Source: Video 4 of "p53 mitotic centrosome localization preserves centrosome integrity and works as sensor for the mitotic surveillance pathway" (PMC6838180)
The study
The authors ask what the p53 protein does at centrosomes during mitosis. They block its localization there in several ways in human nontransformed cells, tumor cells and mouse cells, and compare the outcomes.

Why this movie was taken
It is one of a set of time-lapse recordings of control and treated cells. The cells here are hTERT-immortalized human dermal fibroblasts (HFs, nontransformed) transfected to express a small peptide, HSPA9 amino acids 253–282 (HSPA9p). The peptide binds p53 and keeps it from centrosomes without changing p53 stability or its transcriptional activity. There is no fluorescent marker: this is a single grey panel of transmitted light (DIC in the methods, phase contrast in the video legend), 40x objective, one image every 6 min. The printed clock runs from 0 to 420 min. Scale bar 10 µm. A white arrow is drawn on the frames; the legend does not explain it, but it probably points out the representative cell being followed.

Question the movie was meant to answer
How does a nontransformed human fibroblast expressing this peptide behave around mitosis, what becomes of it, and over what time?

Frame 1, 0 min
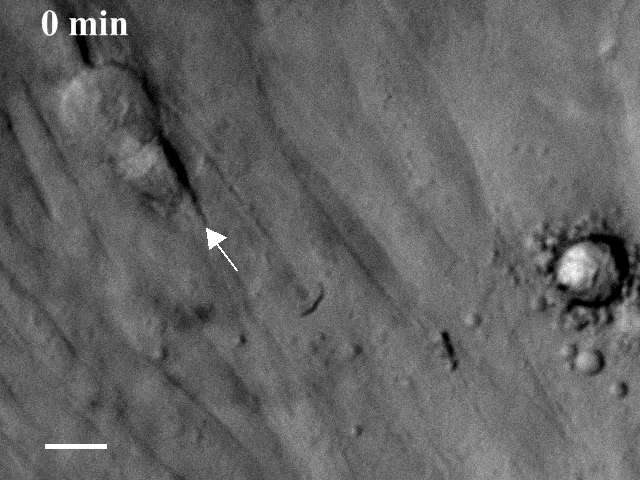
This is a sheet of human dermal fibroblasts, kept proliferating by hTERT but otherwise nontransformed, so their p53 response should be intact. In interphase they adhere flat and lie parallel, as most do here: long, thin cells with barely visible borders. To divide, a fibroblast normally loosens its adhesions, rounds up under cortical actomyosin tension, aligns chromosomes on a spindle organized by two centrosomes, splits and respreads. Other work places some p53 at mitotic centrosomes. HSPA9p displaces that pool while sparing p53 stability and transcriptional activity, so the movie tests whether losing it alone changes how the cell passes through mitosis or what becomes of it afterwards.

The arrowed cell has already departed from the flat state: its body is thick and raised, with a broad rounded part and a smaller lobe beside it, about 30 µm long overall. It could be rounding for mitosis, or be a pair of daughters that have just divided; with no chromosome marker and no earlier frame, I can't yet tell.

Across the field, a compact, highly refractile cell about 12 µm wide is ringed by small vesicles or blebs. It is probably dying or dead, though a single frame cannot prove it, nor link its condition to the peptide or to mitosis.

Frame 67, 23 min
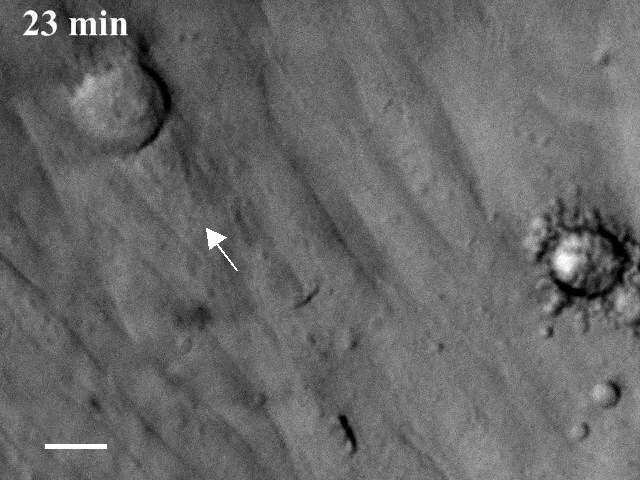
The arrowed fibroblast completes its rounding, most likely entering mitosis. Its smaller lobe sinks and narrows within the first 11 min, is only a thin tail by 17 min, and has gone by 23 min, leaving a single sphere about 15–17 µm across. This makes the earlier alternative, a freshly divided pair, unlikely: daughters would be expected to remain as two bodies and respread. Inside the cell, an oval body about 5 µm long, probably a nucleolus, is distinct at 0–11 min and fades from 17 min. Nucleoli disassemble in open mitosis (PMC4032110), so its fading supports mitotic entry, though chromosomes and spindle poles are not resolved. Underneath, focal adhesions are probably being dismantled while cortical actomyosin tension and osmotic pressure draw the cell into a ball, making room for a spindle. A ragged fringe along one edge may be retraction fibres still holding it to the substrate. Rounding can also precede death, but the otherwise smooth outline favours mitosis.

The compact cell across the field neither divides nor respreads. It keeps its fringe of blebs, which rearranges between time points, consistent with the earlier reading of dying or dead. The flat neighbours stay attached.

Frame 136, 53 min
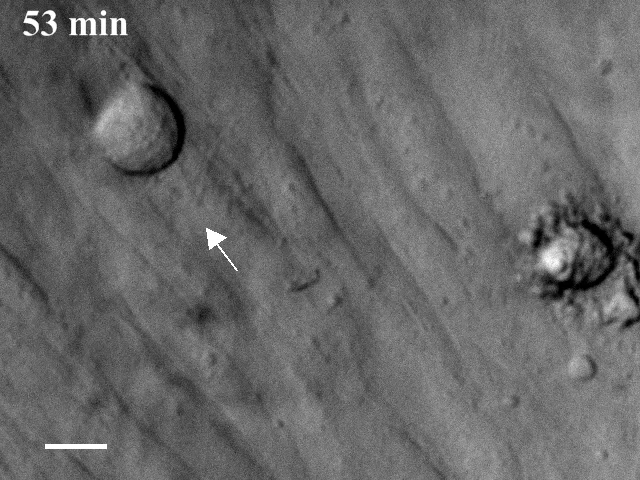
The arrowed fibroblast stays rounded and undivided, consistent with a cell still before anaphase. It has now been a single ball for about 30 min, with no elongation, cleavage furrow or respreading. The ragged fringe along one edge recedes by 35 min, leaving a cleaner outline by 53 min, and the cell tightens slightly to roughly 15 µm while shifting about 5 µm along the sheet. It is probably now held by only a few retraction fibres, with cortical actomyosin keeping it stiff.

The oval body inside it, probably the nucleolus, can no longer be traced by 35 min, which strengthens the case that the nucleus has broken down for mitosis. Chromosomes may still be attaching to the spindle, with the checkpoint restraining anaphase until they do; no metaphase plate is resolved, so this is inference. In other human cells, reaching anaphase often takes 20–60 min, so this duration does not yet show a delay caused by displacing p53. The smooth, bleb-free surface gives no sign of death.

The blebbed cell remains compact, its fringe still rearranging without recovery, and the flat neighbours stay spread.

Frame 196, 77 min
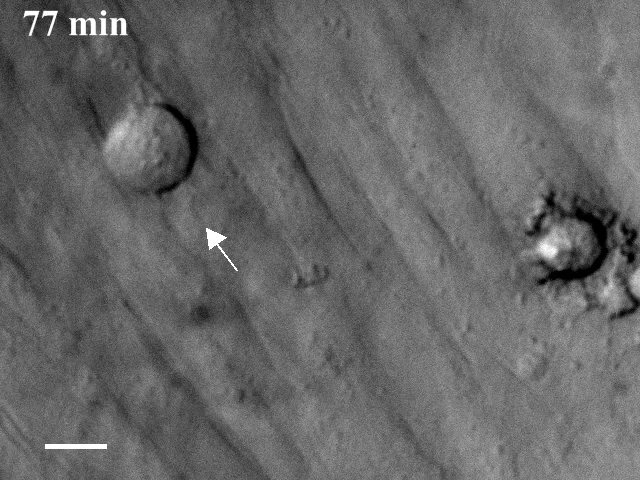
The arrowed fibroblast is still held in its rounded state, now about 54 min after it finished rounding, and has not entered a visible anaphase. It stays a single ball of roughly 14–15 µm with no elongation, furrow or respreading, and moves about 3 µm along the sheet. Thin strands still run from one side onto the sheet, probably retraction fibres that keep the track for later respreading. If it is mitotic, the spindle checkpoint is probably still blocking anaphase, whether from ordinary slow chromosome attachment or from a spindle-pole defect after p53 displacement. The time is now near the upper end of the usual range, so a delay is becoming plausible but is not established. Its membrane stays smooth, without blebs.

The blebbed cell loses much of the fringe on one side while its body stays compact. A nearby vesicle, bearing a short thread that points toward it at 59 min, fades by 77 min, perhaps by losing its contents or leaving focus. This fits continued breakdown of a dying or dead cell.

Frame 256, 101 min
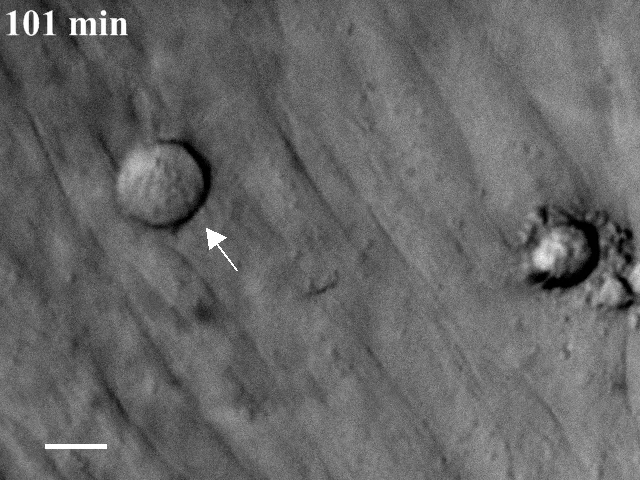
The arrowed fibroblast remains rounded and undivided, now 78 min after it finished rounding, so if it is mitotic its delay before anaphase looks more likely. A slightly oval outline at 83 min relaxes back to a sphere of about 15 µm by 101 min without a furrow, so it was not the start of cleavage. The spindle checkpoint is probably still sensing unattached or poorly attached chromosomes; faulty spindle poles after p53 displacement could cause this, but one cell without a control or chromosome marker cannot show it.

The cell shifts about 6 µm along the sheet relative to its flat neighbours, trailing a thin strand behind it. Rounded cells crawl little, so remaining fibres or the cells beneath probably pull or carry it, showing how weakly it is attached. Its surface stays smooth and free of blebs, so there is no visible sign of death.

The blebbed cell stays compact within its debris, without recovering.

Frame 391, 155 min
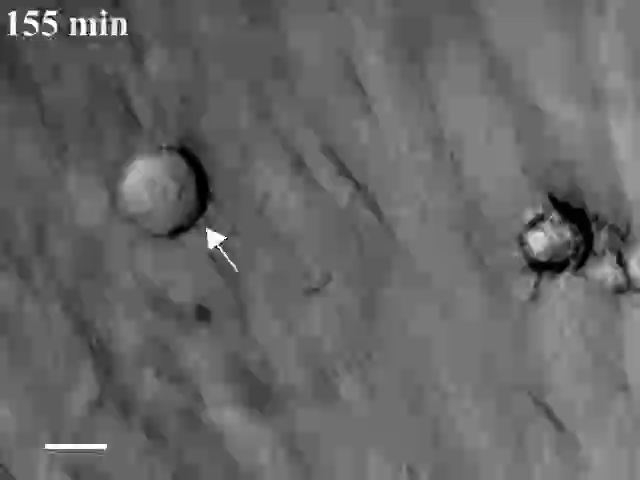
The arrowed fibroblast is still rounded and undivided 132 min after it finished rounding, so if it is mitotic, this is now a clear prolongation by the usual standards for nontransformed human cells. It stays a sphere of about 14–15 µm, without elongation, furrow or respreading, and its earlier drift nearly stops. Sustained checkpoint signalling is probably preserving cyclin B–CDK1 activity, which keeps the cortex tense. A spindle-pole defect after p53 displacement could be the source, but the spindle remains unseen.

In nontransformed RPE1 cells, losing centrosomes lengthens mitosis from about 30 to about 100 min, and the cells then arrest in G1 through 53BP1, USP28 and p53 (PMC4946878). This cell might still divide, slip out undivided or die.

The blebbed cell stays compact and keeps remodelling its ragged fringe, without recovery, while neighbours remain spread.

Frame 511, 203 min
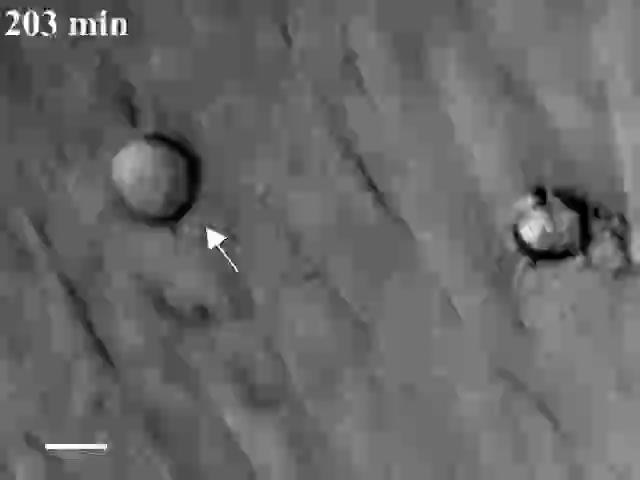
The arrowed fibroblast stays rounded and undivided, now 180 min after it finished rounding, so if it is mitotic the arrest is holding rather than resolving slowly. It remains a smooth sphere of about 14 µm, with no furrow, flattening or blebs. Respreading without a furrow would suggest mitotic slippage, the gradual loss of cyclin B despite an active checkpoint; its absence fits CDK1 activity still being high enough to keep the cortex tense. A persistent spindle-pole fault after p53 displacement remains a candidate cause, but roundness alone cannot exclude a cell that has stalled or is failing for another reason.

The blebbed cell carries one larger vesicle on its edge for much of this interval, while its ragged fringe thins on the underside. It stays compact without respreading, as expected of a dying or dead cell. Both rounded bodies shift only about 2 µm, in a similar direction, probably carried by the underlying sheet, whose flat cells stay attached.

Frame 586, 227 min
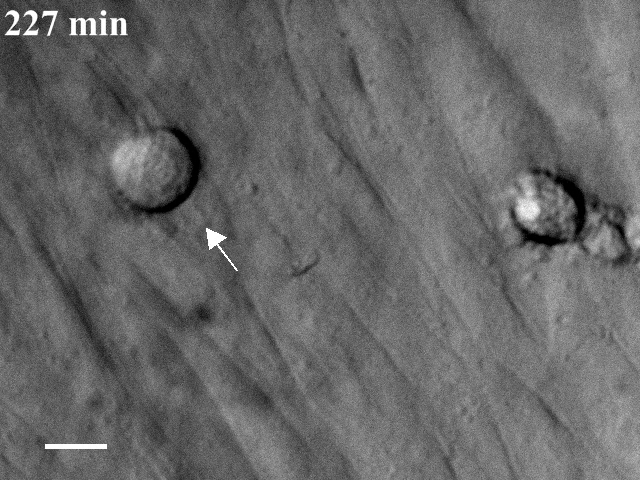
The arrowed fibroblast is still rounded and undivided 204 min after it finished rounding, so the presumed mitotic arrest holds. It keeps a diameter of about 14 µm, with no elongation, furrow or respreading, consistent with sustained CDK1 activity and cortical tension. At 227 min short strands show more clearly at its upper edge, along the line of a neighbouring fibre. They may be retraction fibres coming into focus or a first small loosening of the cortex; a single time point cannot separate these, and there is no definite bleb. The spindle fault that p53 displacement might cause remains unseen.

The blebbed cell loses the larger vesicle on its edge by about 215 min, probably by resorption or collapse, while its interior turns coarsely granular around a compact, refractile spot. That spot could be condensed nuclear material or a vacuole; either suits continued degeneration. Its debris stays attached, and the flat neighbours remain spread.

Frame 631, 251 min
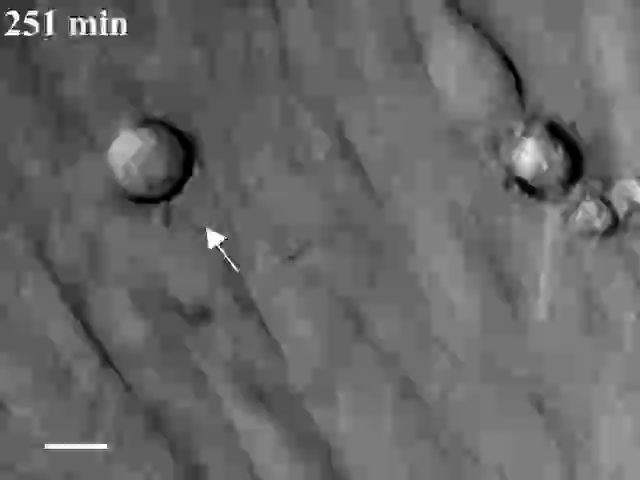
The arrowed fibroblast remains rounded and undivided 228 min after it finished rounding, so the presumed mitotic arrest holds. It keeps its diameter of about 14 µm, without furrow or respreading, and the strands on its upper edge have faded by 245 min. This weakens the suggestion that its cortex was loosening. Image compression blurs its interior at 251 min, so I read nothing about chromosomes there.

The main change is in a flat fibroblast beside the blebbed cell. Its border thickens into a raised, curved edge ending at that cell by 245 min, while the blebbed cell moves about 7 µm toward it, with its attached debris following less far. A thin straight line opens behind, perhaps a stretched fibre or another cell's margin. The neighbour is probably contracting or retracting by actomyosin tension and towing the degenerating cell; early rounding is possible but unproven. The arrowed cell shifts only 1–2 µm, so the pull is local.

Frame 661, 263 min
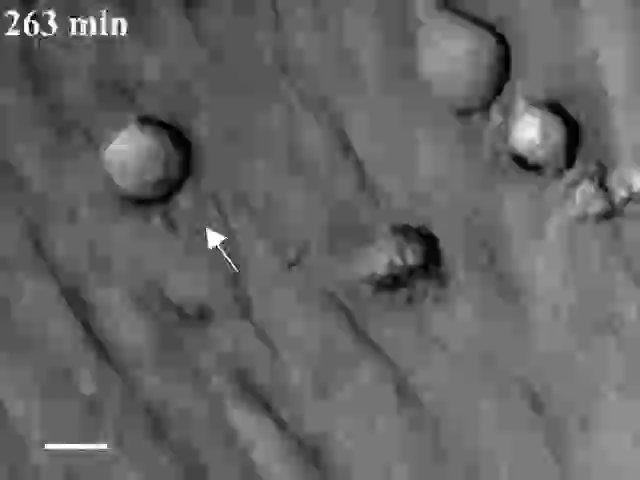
A second fibroblast, the neighbour beside the blebbed cell, now rounds up, probably to enter mitosis. Its curved edge changes little by 257 min, but by 263 min it closes into a smooth, raised body about 15 µm wide, with a short extension still running along the sheet. This favours the early rounding I left open at 251 min over simple retraction: adhesions are probably being released while cortical tension draws the cell in. Smoothness argues for mitosis over death, though chromosomes are unseen. The blebbed cell shifts another 3–4 µm toward it, probably still tethered, without recovering.

The arrowed fibroblast remains a sphere of about 14 µm, undivided 240 min after rounding, so its presumed arrest persists.

A ragged body about 11 µm across appears near it at 257 min and lies nearly 40 µm away by 263 min. That is far too fast for fibroblast crawling, so it is probably a loose dead cell or debris drifting in the medium, not a local death.

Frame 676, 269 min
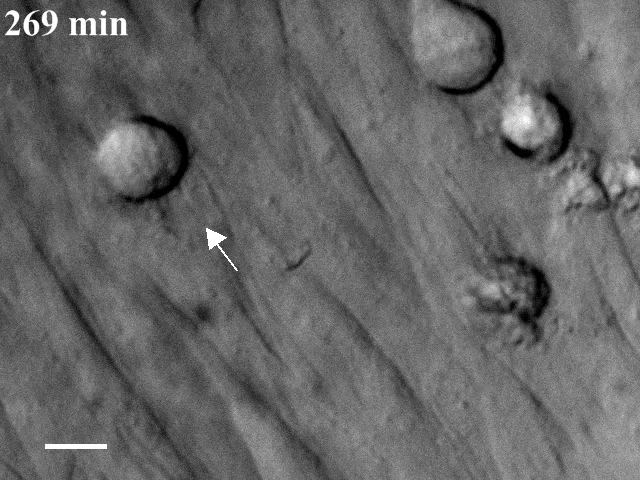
The arrowed fibroblast stays in its presumed mitotic arrest, undivided 246 min after it finished rounding. It remains about 14 µm across, with no furrow, blebs or respreading, so cortical tension, probably sustained by CDK1 activity, has not collapsed. Its interior looks finely granular now that compression no longer blurs it, but no chromosome plate or spindle can be made out, so a p53-dependent spindle-pole fault remains a guess.

The second fibroblast keeps rounding. By 269 min the small foot at its lower edge has gone, leaving a smooth outline, as expected if the last adhesions there are being released on the way into mitosis. The blebbed cell shifts about 2 µm with it and keeps nearly the same spacing, which supports a tether between them.

The ragged body moves another 18 µm or so over flat cells that stay in place. This strengthens the reading of loose dead material, not a crawling cell.

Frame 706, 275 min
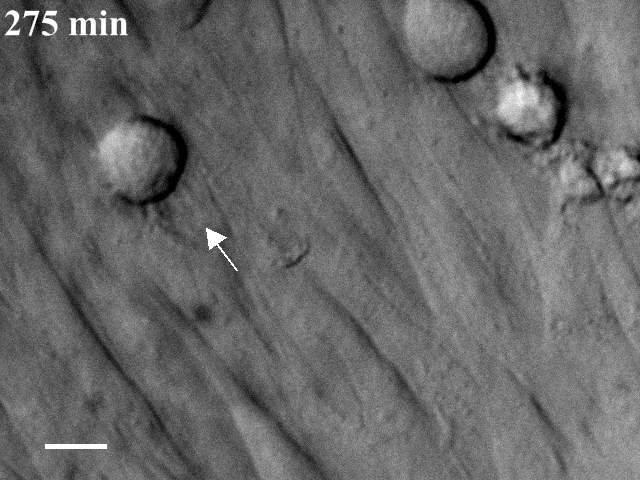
The arrowed fibroblast holds its presumed mitotic arrest, undivided 252 min after it finished rounding. It stays about 14 µm across, without furrow, blebs or respreading. Short strands at its lower edge stand out a little more, probably retraction fibres shifting in focus, since the cell body has not begun to flatten.

The second fibroblast stays smooth and round and moves about 2 µm away from the debris. The blebbed cell follows by a similar distance, again as if tethered. Small knobs now roughen the blebbed cell's upper edge, which was smoother at 269 min. Residual cortical contraction or passive breakdown of the membrane could produce them; neither suggests recovery.

The ragged body is gone from the field within this single 6-min interval, and the flat fibroblasts beneath where it lay remain spread and intact. This further supports loose dead material carried off in the medium, not a local cell that detached or burst.

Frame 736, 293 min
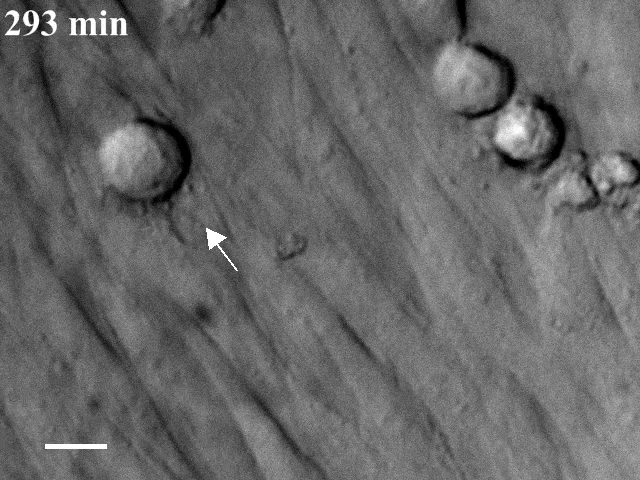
The second fibroblast divides, confirming that its rounding was mitotic. It is perhaps slightly elongated at 281 min, and by 287 min a sharp notch separates two raised bodies, one partly outside the field; the visible daughter is about 12 µm across. Anaphase and furrowing therefore fell mostly within one 6-min step, as expected once the checkpoint releases the anaphase-promoting complex and an actomyosin ring constricts. Division came only about 20–25 min after this cell rounded up, so these culture conditions permit normal timing. Whether it expresses the peptide is unknown, so it is not a formal control.

The arrowed fibroblast, by contrast, remains a 14 µm sphere without a furrow 270 min after rounding, which strengthens the case for a defect particular to that cell. The strands at its lower edge are clearer, but its body has not flattened.

The blebbed cell moves 3–4 µm back toward its debris as the daughter comes up against it, probably pushed, and its upper edge smooths.

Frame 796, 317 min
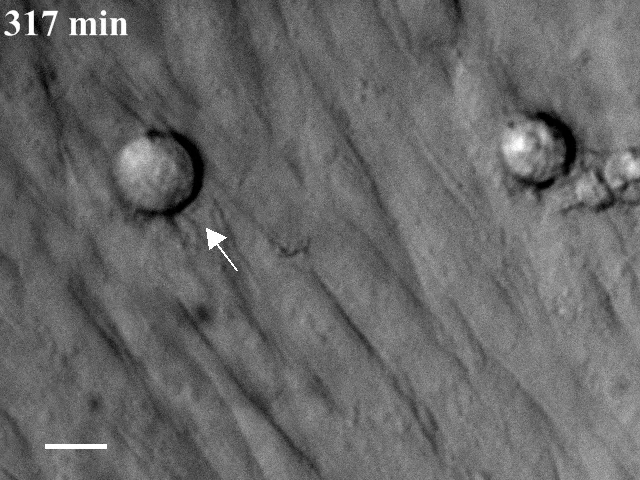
The second fibroblast's visible daughter completes its exit from mitosis by respreading. It is still a raised ball at 293 min, starts to sink by 299 min, is a low mound tapering along the sheet by 305 min, and is almost indistinguishable from its flat neighbours by 317 min, about 30 min after furrowing. Falling CDK1 activity is probably relaxing the cortex while new focal adhesions form. Its sister, mostly out of view, also loses its raised edge. A third raised body at the same margin, nearer the arrowed cell, has a ragged edge at 293 min, is smooth at 299 min and flattens by about 305 min. Brief cortical blebbing followed by respreading would fit another cell leaving mitosis, though too little of it is visible to be sure.

The arrowed fibroblast does none of this. It remains a smooth sphere of about 14 µm, undivided 294 min after rounding and carried about 3 µm along the sheet. Nearby respreading shows that local substrate and medium permit adhesion, so its roundness probably reflects its own persistent mitotic state.

The blebbed cell, left behind as the daughter flattens, stays compact beside its debris.

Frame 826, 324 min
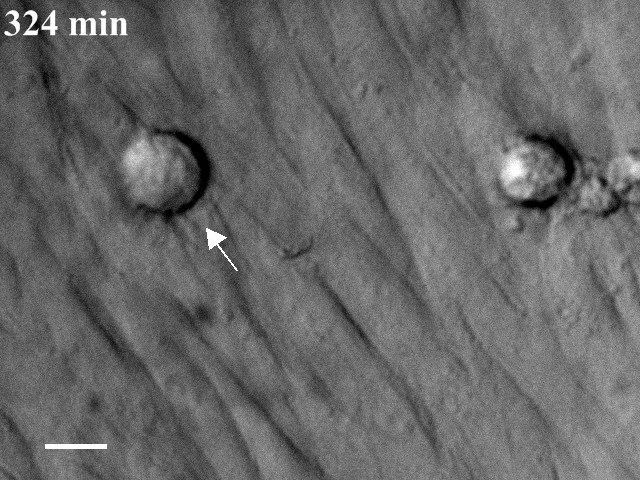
The arrowed fibroblast holds its presumed mitotic arrest, undivided about 300 min after it finished rounding. It stays about 14 µm across, with no furrow, bleb or flattening, so neither slippage nor overt death is visible. It moves only 1–2 µm, and its upper edge now meets a short, straight strand at a slight corner. That could be a retraction fibre under tension or the margin of a flat cell beneath; one time point does not make it the start of respreading.

The blebbed cell shifts about 3–4 µm, while its attached debris moves about 1 µm, so their link is probably loose. A vesicle 2–3 µm wide now lies just beyond its lower edge, probably shed or pulled out from the ragged fringe there, and its interior rearranges around a rounded, vacuole-like area. This fits continuing degeneration. The respreading daughter's last raised edge fades further into the flat sheet, as its return to interphase shape finishes.

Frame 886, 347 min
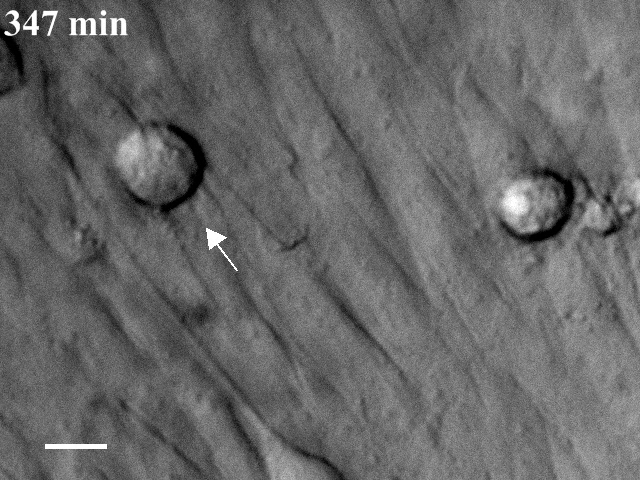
The arrowed fibroblast is still held in its presumed mitotic arrest, undivided 324 min after it finished rounding. It keeps a diameter of about 14 µm and moves only about 1 µm, without furrow, bleb or flattening. The strands at its lower edge become less distinct, so they did not lead to respreading, and slippage still has no visible support.

At the field's lower margin, a tapered fibroblast thickens, and by 347 min its straight edge bulges into a raised curve. It may be starting to round for mitosis, as the second fibroblast did, but local contraction would look similar. A round, raised body also comes into view at the opposite margin from 335 min; too little is visible to tell a mitotic cell from loose dead material.

The blebbed cell slides 5–6 µm along the sheet, mostly by 342 min, while its debris follows less far and thin strands still span the gap. This supports a loose tether and passive transport by the flat cells beneath, without recovery.

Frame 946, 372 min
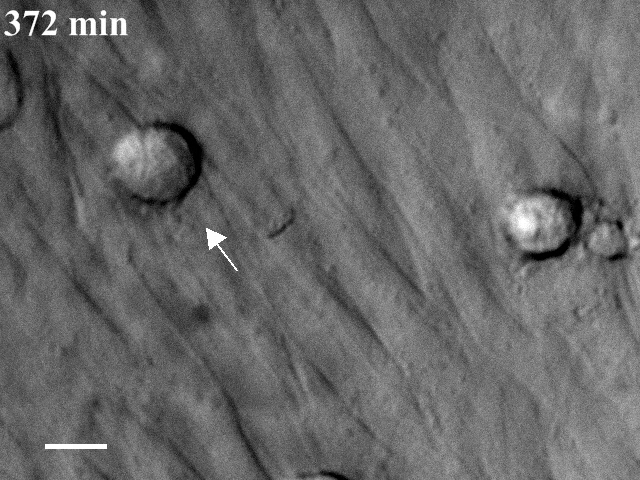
The arrowed fibroblast remains in its presumed mitotic arrest, undivided 349 min after it finished rounding. It moves only about 1 µm and looks slightly oval by 372 min, roughly 13 by 15 µm. Without a furrow, blebs or spreading edges, this slight change is not evidence of anaphase, slippage or death; the earlier oval shape relaxed again.

The fibroblast at the lower margin continues contracting. It withdraws its tapered end by about 359 min, leaving only a smooth, raised cap in view from 366 min. This strengthens the case for mitotic rounding, with adhesions released as the cortex tightens, but its fate is hidden. The round body at the opposite margin stays, so it is probably an attached cell; its rim thins, perhaps as it begins to flatten.

The blebbed cell and its debris now shift together by about 3–4 µm, probably carried by the sheet. Small projections form beneath it and partly recede, while the adjacent debris rounds into a vesicle, consistent with continued degeneration.

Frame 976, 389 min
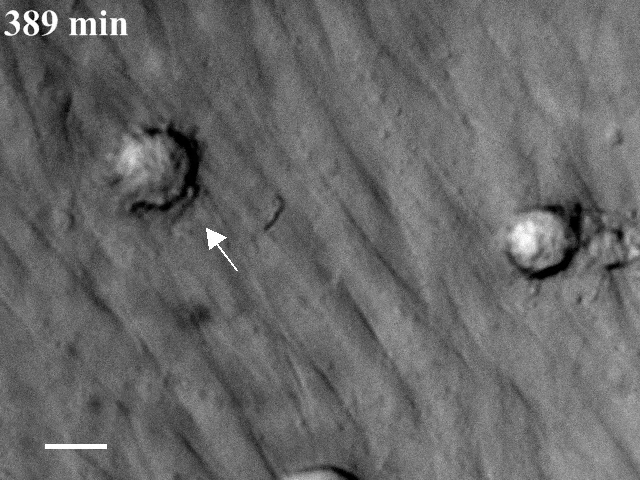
The arrowed fibroblast leaves its stable rounded state, probably beginning to die without dividing. Small knobs break its smooth outline by 377 min, 354 min after it finished rounding. Short spikes and bumps surround much of it by 384 min, and by 389 min its edge is ragged and its surface coarsely folded, while the body stays round and about 13 µm across. With no furrow or flattening edge, division and ordinary respreading fit poorly. During prolonged mitotic arrest, other cells can lose Mcl-1 and activate caspases, and caspase-cleaved ROCK1 then drives actomyosin blebbing; that may be happening here. Mitotic slippage with a disturbed cortex remains possible, since no death marker is present.

The round body at the nearby margin loses its raised rim by 377 min, either flattening or leaving view. The lower-margin fibroblast remains rounded. The originally blebbed cell moves about 3 µm along the sheet, and its adjacent vesicle becomes irregular, without recovery.

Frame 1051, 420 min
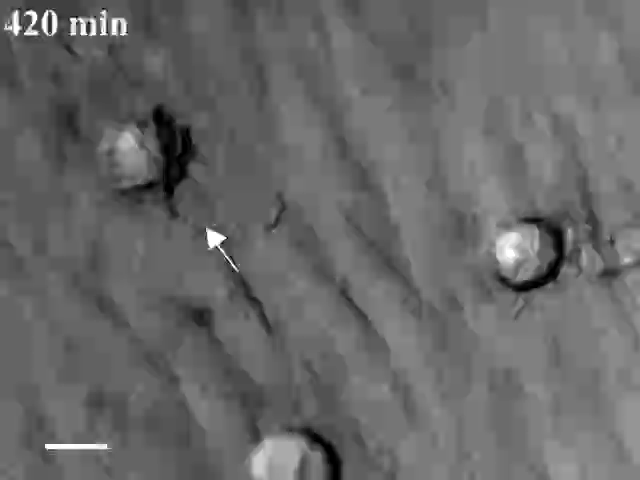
The arrowed fibroblast goes further into what looks like apoptosis without dividing. Blebs cover much of its surface at 395–401 min. By 413 min its main body has drawn in to about 11 µm, with a ragged cluster of protrusions on one side, and the lopsided shape remains at 420 min, though compression blurs its details. Blebbing sustained for over 40 min, with shrinkage and no respreading, weakens slippage as an explanation; caspase-driven actomyosin contraction is probably pinching the cortex off its membrane. So the cell stayed smooth and round for about 354 min, then began to break down. This fits death during mitotic arrest after p53 displacement, but without a chromosome marker or matched control neither the arrest nor its cause is proven.

The lower-margin fibroblast comes further into view as a smooth dome about 15 µm wide. A straight dark band crosses its interior from about 407 min, probably a metaphase plate seen edge-on, which would make its rounding mitotic; a surface fold is possible. It has been rounded for about an hour without a visible furrow, so its fate is open. The originally blebbed cell stays compact, drifting slightly from its debris, and the flat neighbours remain attached.

